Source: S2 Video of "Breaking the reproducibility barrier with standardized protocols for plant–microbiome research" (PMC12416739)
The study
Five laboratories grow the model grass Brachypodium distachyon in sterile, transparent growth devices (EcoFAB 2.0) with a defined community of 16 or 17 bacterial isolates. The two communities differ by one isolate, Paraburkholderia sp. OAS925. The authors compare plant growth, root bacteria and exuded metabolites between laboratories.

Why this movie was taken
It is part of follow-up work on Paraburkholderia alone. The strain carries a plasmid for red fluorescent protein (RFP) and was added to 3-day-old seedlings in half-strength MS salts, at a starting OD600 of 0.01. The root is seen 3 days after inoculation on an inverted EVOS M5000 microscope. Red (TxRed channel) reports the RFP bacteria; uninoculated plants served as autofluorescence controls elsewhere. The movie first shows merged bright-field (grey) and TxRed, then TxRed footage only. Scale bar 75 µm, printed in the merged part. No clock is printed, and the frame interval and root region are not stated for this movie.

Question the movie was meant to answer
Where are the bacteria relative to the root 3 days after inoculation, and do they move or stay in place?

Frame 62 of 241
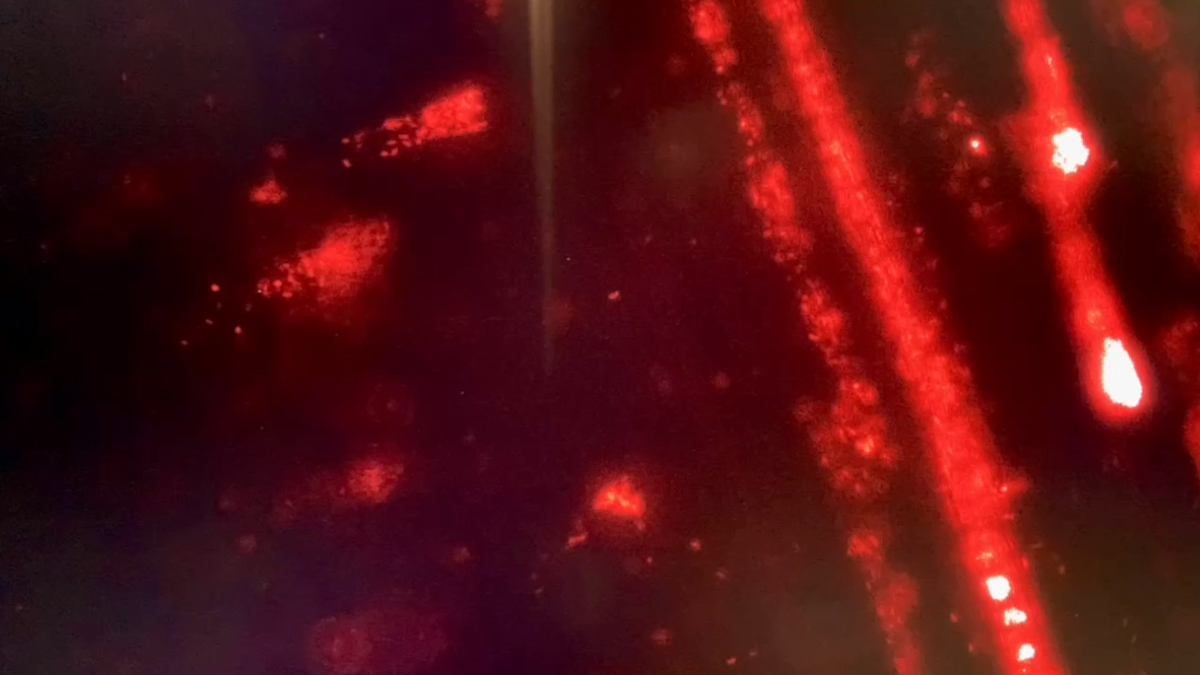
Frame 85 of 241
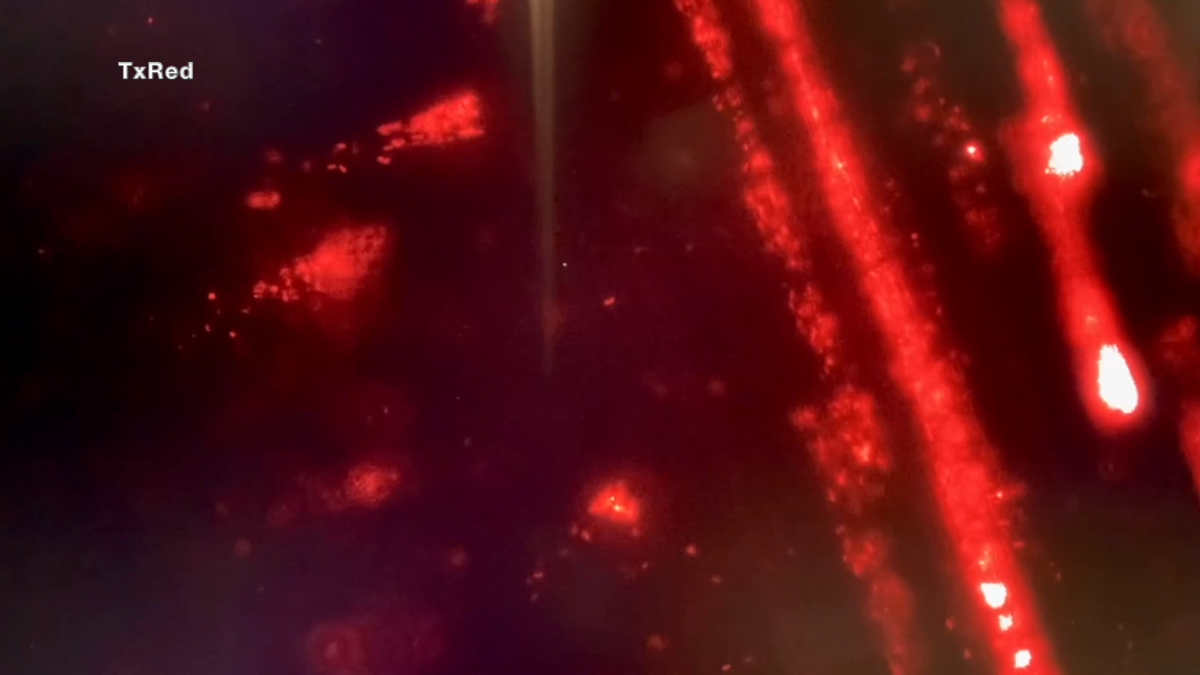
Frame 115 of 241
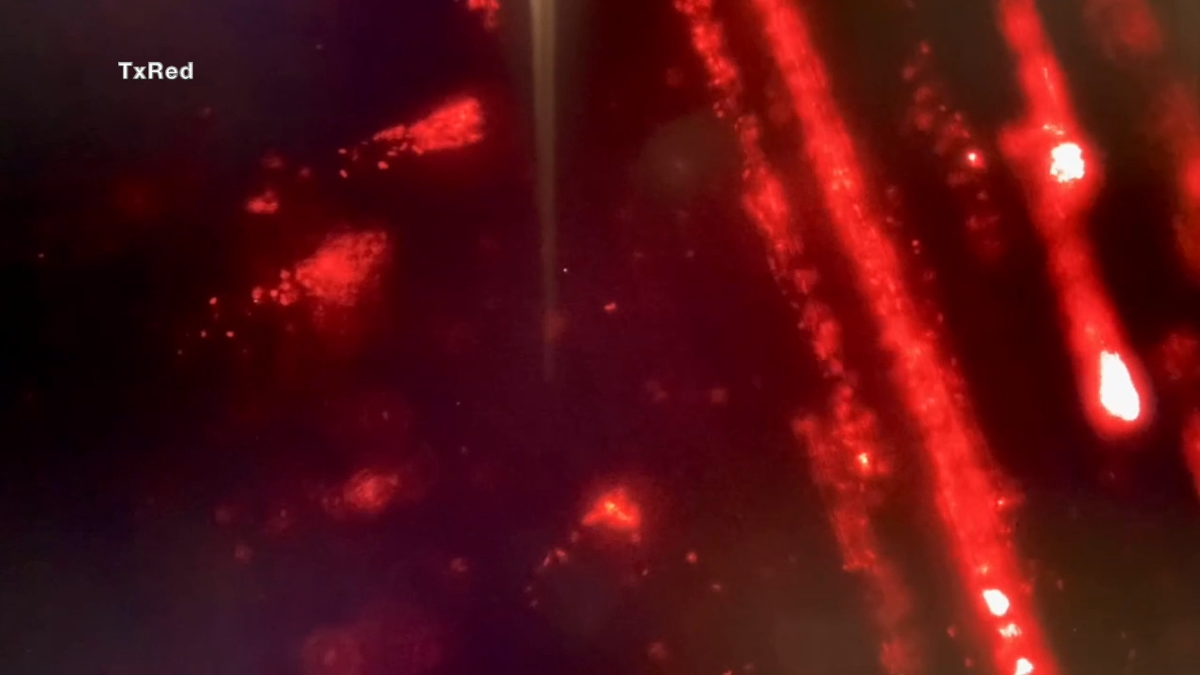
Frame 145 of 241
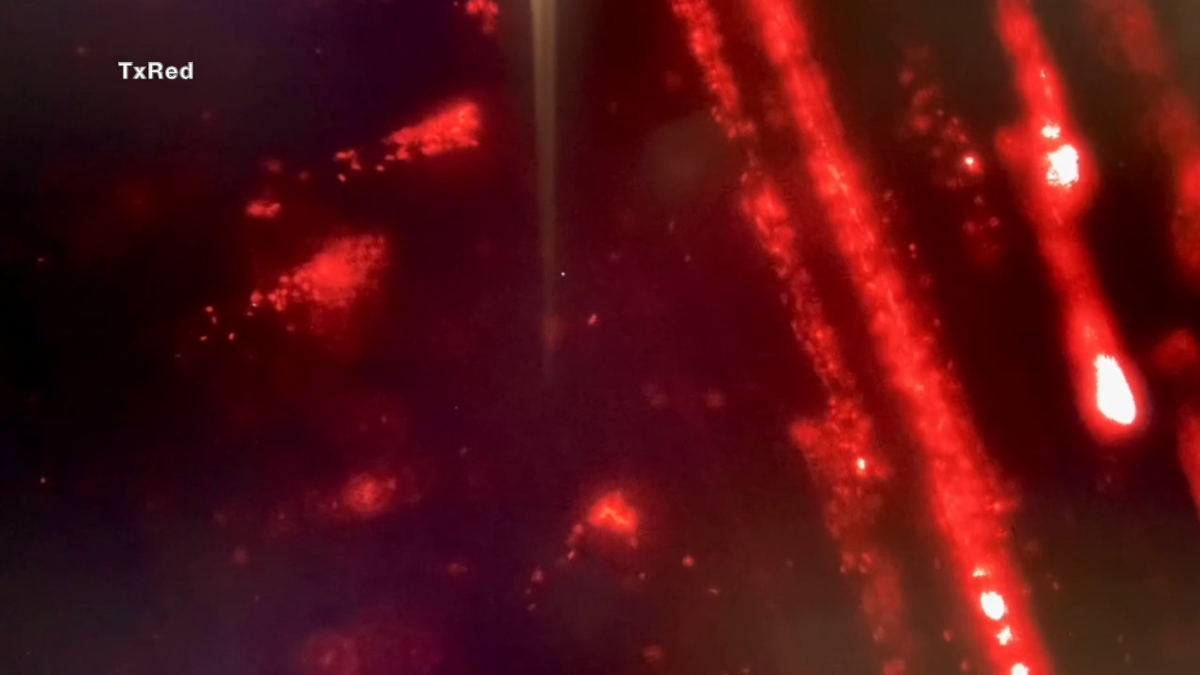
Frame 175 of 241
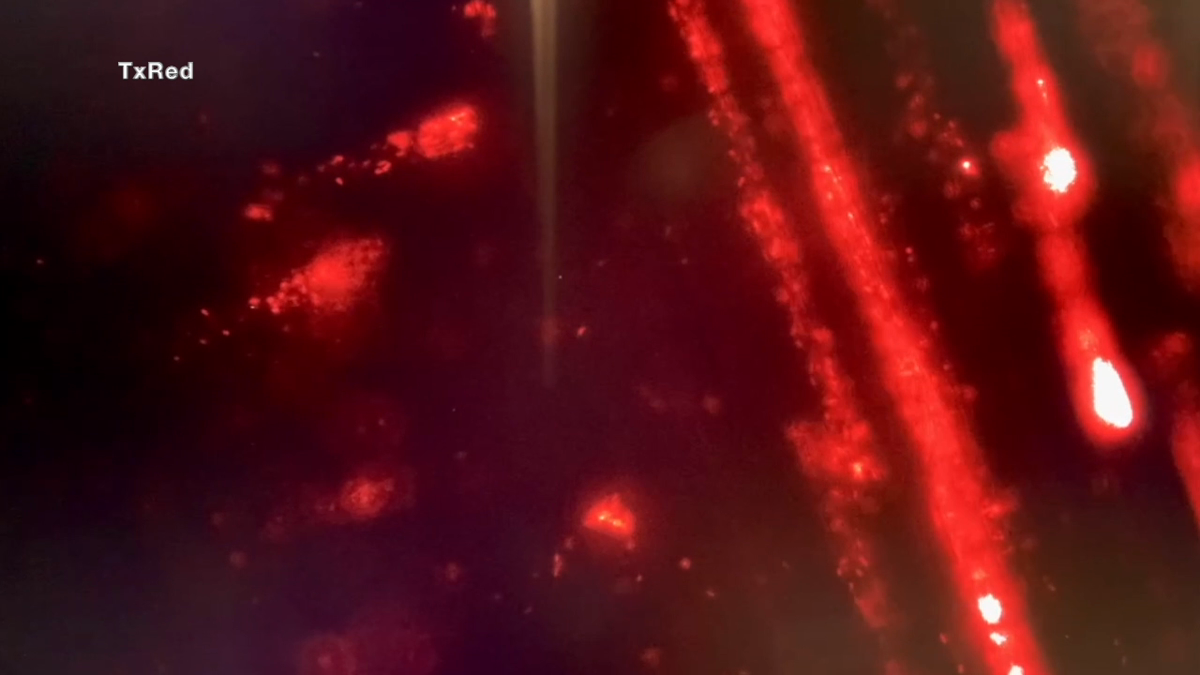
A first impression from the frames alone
Settled groups exchange members through two-way traffic along narrow paths. Seen in frames and recorded in the notes: single bacteria leave the cluster, travel about 10-15 µm, reverse and return while neighbours stay still, and spots in the chain pass each other in opposite directions. Established knowledge: both pilus-driven and flagellar movement can help related bacteria colonize plants, and streaming plant cytoplasm can run both ways. Inference: a root-attached cluster three days old may be a station that trades cells instead of a sealed microcolony. One shared current cannot explain opposite moves side by side.

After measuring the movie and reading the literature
Bacteria run both ways beside a root colony
On a grass root, a few glowing bacteria run outward and inward along a narrow strip beside a packed colony, and one was seen joining the colony and another leaving it, but no single cell was followed out and back.

What cannot be tested here comes first. There is no clock, no killed-cell control, no mutant, no actin inhibitor and no z-stack of this field, so the cause of the movement and whether the bacteria are inside or on the root are open. And the first reader's central image, a cell that leaves the cluster, turns and returns, was seen in 0 of 11 tracks.

What is seen is still real movement. After the frozen merged still (frames 2-61) and registration of drift, the strip beside the lower cluster holds 11 tracks; 7 make runs of at least 4 um, 3 run 10-14 um, and 2 reverse within the track. Outward and inward moves coincide in 10 frames, so one uniform current does not explain them. One spot joins the cluster near frames 105-107 and one leaves it at 223-232. In the chain, 83 of 427 short tracks move, equally in both directions, though dense spots may swap identity. The upper hair repeats it weakly, 5 of 88 tracks. Control areas give 0 of 70 and 0 of 9, but one slow one-way mover crosses the central field (1 of 9).

The strip has a shape. Nine of nine displacing tracks from a wide search start and end in a band about 4 um wide, and by a one-landmark overlay it lies on a root hair. Four of 11 tracks reach 28-31 um and none goes further. A closed plant space would explain that; so would a surface film or sticking at an immobile spot near 32 um. Some wobbling spots by the middle hair lie outside its outline, and the global overlay was poor. I put an inside location at about one in three.

Streaming remains a serious rival: root-hair organelles run both ways and turn, and outward and inward steps here are partly sorted by lane. Overlapping lanes and a mid-way pause and reversal favour self-propelled cells. A first tracker saw only one reversal and an outward excess.

The source paper already reports 'active swimming surrounding root cells' in this video; S9 Fig, the figure of this experiment, shows stills only. S11, the soft-agar assay, was not opened. Bacteria inside grass root hairs are known, as is the idea that root bacteria move out and return. What is left as new is modest: measured two-way runs along a hair-shaped strip, with one joining and one leaving event, in one field of one plant. 'Settled groups exchange members' is wider than the counts allow.

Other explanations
1. Plant streaming carrying bacteria (about 25%), untested without an inhibitor. For: root-hair organelles move both ways and turn (PMC3953408); cyclosis of intracellular bacteria is proposed (PMC9375544). Also for: partial lane differences, outward steps favouring -1 to 2 um (65 out, 38 in) and inward 2-4 um (15 out, 24 in), and mean lateral 3.54 out against 1.39 in at 8-15 um. Against: lanes overlap, and track 5 pauses about 20 frames near 19 um then reverses.
2. Pilus-driven surface movement (about 10%, within or beside the main reading): not excluded without a clock or mutants. The paper cites flagellar genes and soft-agar swimming.
3. Brownian motion (about 3%): against, 10-14 um directed runs in 3 of 11 tracks beside still spots.
4. Drift or display artefact (below 2%): residual drift 0.6 um; 0 of 70 and 0 of 9 movers in two control areas.
5. One uniform current: against, simultaneous opposite moves in 10 frames. A diverging or circulating flow is not excluded by this.

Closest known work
Nearest: PMC12416739 itself (opened): swimming around root cells in this same movie. Left as new: measured two-way runs, reversals in 2 of 11 tracks, one joining and one leaving event, and the strip lying on a hair.
PMC5647395 (passages opened): GFP endophyte on and inside root hairs of ryegrass and corn; same site, no shuttling in the passages read.
PMC6164190 (passages opened): rhizophagy cycle; states that root bacteria move out and return, and exit at hair tips; figures listed are stained preparations.
PMC9375544 (passages opened): E. coli on Bermuda grass and tomato; cyclosis stated as model.
PMC4038436 (passages opened): live video of moving particles in banana cells, persisting with actin drugs; other plant and tissue, Brownian-like motion.
PMC12961261 (passages opened): rhizobia in infection threads move 2-6 um per hour, judged passive.
PMC3953408 (passages opened): organelle streaming, the main rival.

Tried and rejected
Full out-and-back trips to the cluster: 0 of 11 tracks; the first version's 'back to about 12 um by f160' joined tracks 4 and 6 by eye and is withdrawn as a single-cell trip. Two trackers disagree on reversals in the lower strip (1 in a check, at least 2 tracks). The strip tracker searches only about +/-4 um, so it cannot test confinement; the box tracker does (9 of 9). Streaming lanes: partial sorting found, so weakened, not excluded. Central-field mover (1 of 9) was left out before and is now reported. Global still-to-TxRed fit poor (r = 0.67). Fast apparent jumps (f106, f130, f152, f174) unresolved and not used as speeds. Failed scripts: checks. A shuffled-link control for the chain and tracking of the faint upper-hair traces were not run (call budget).

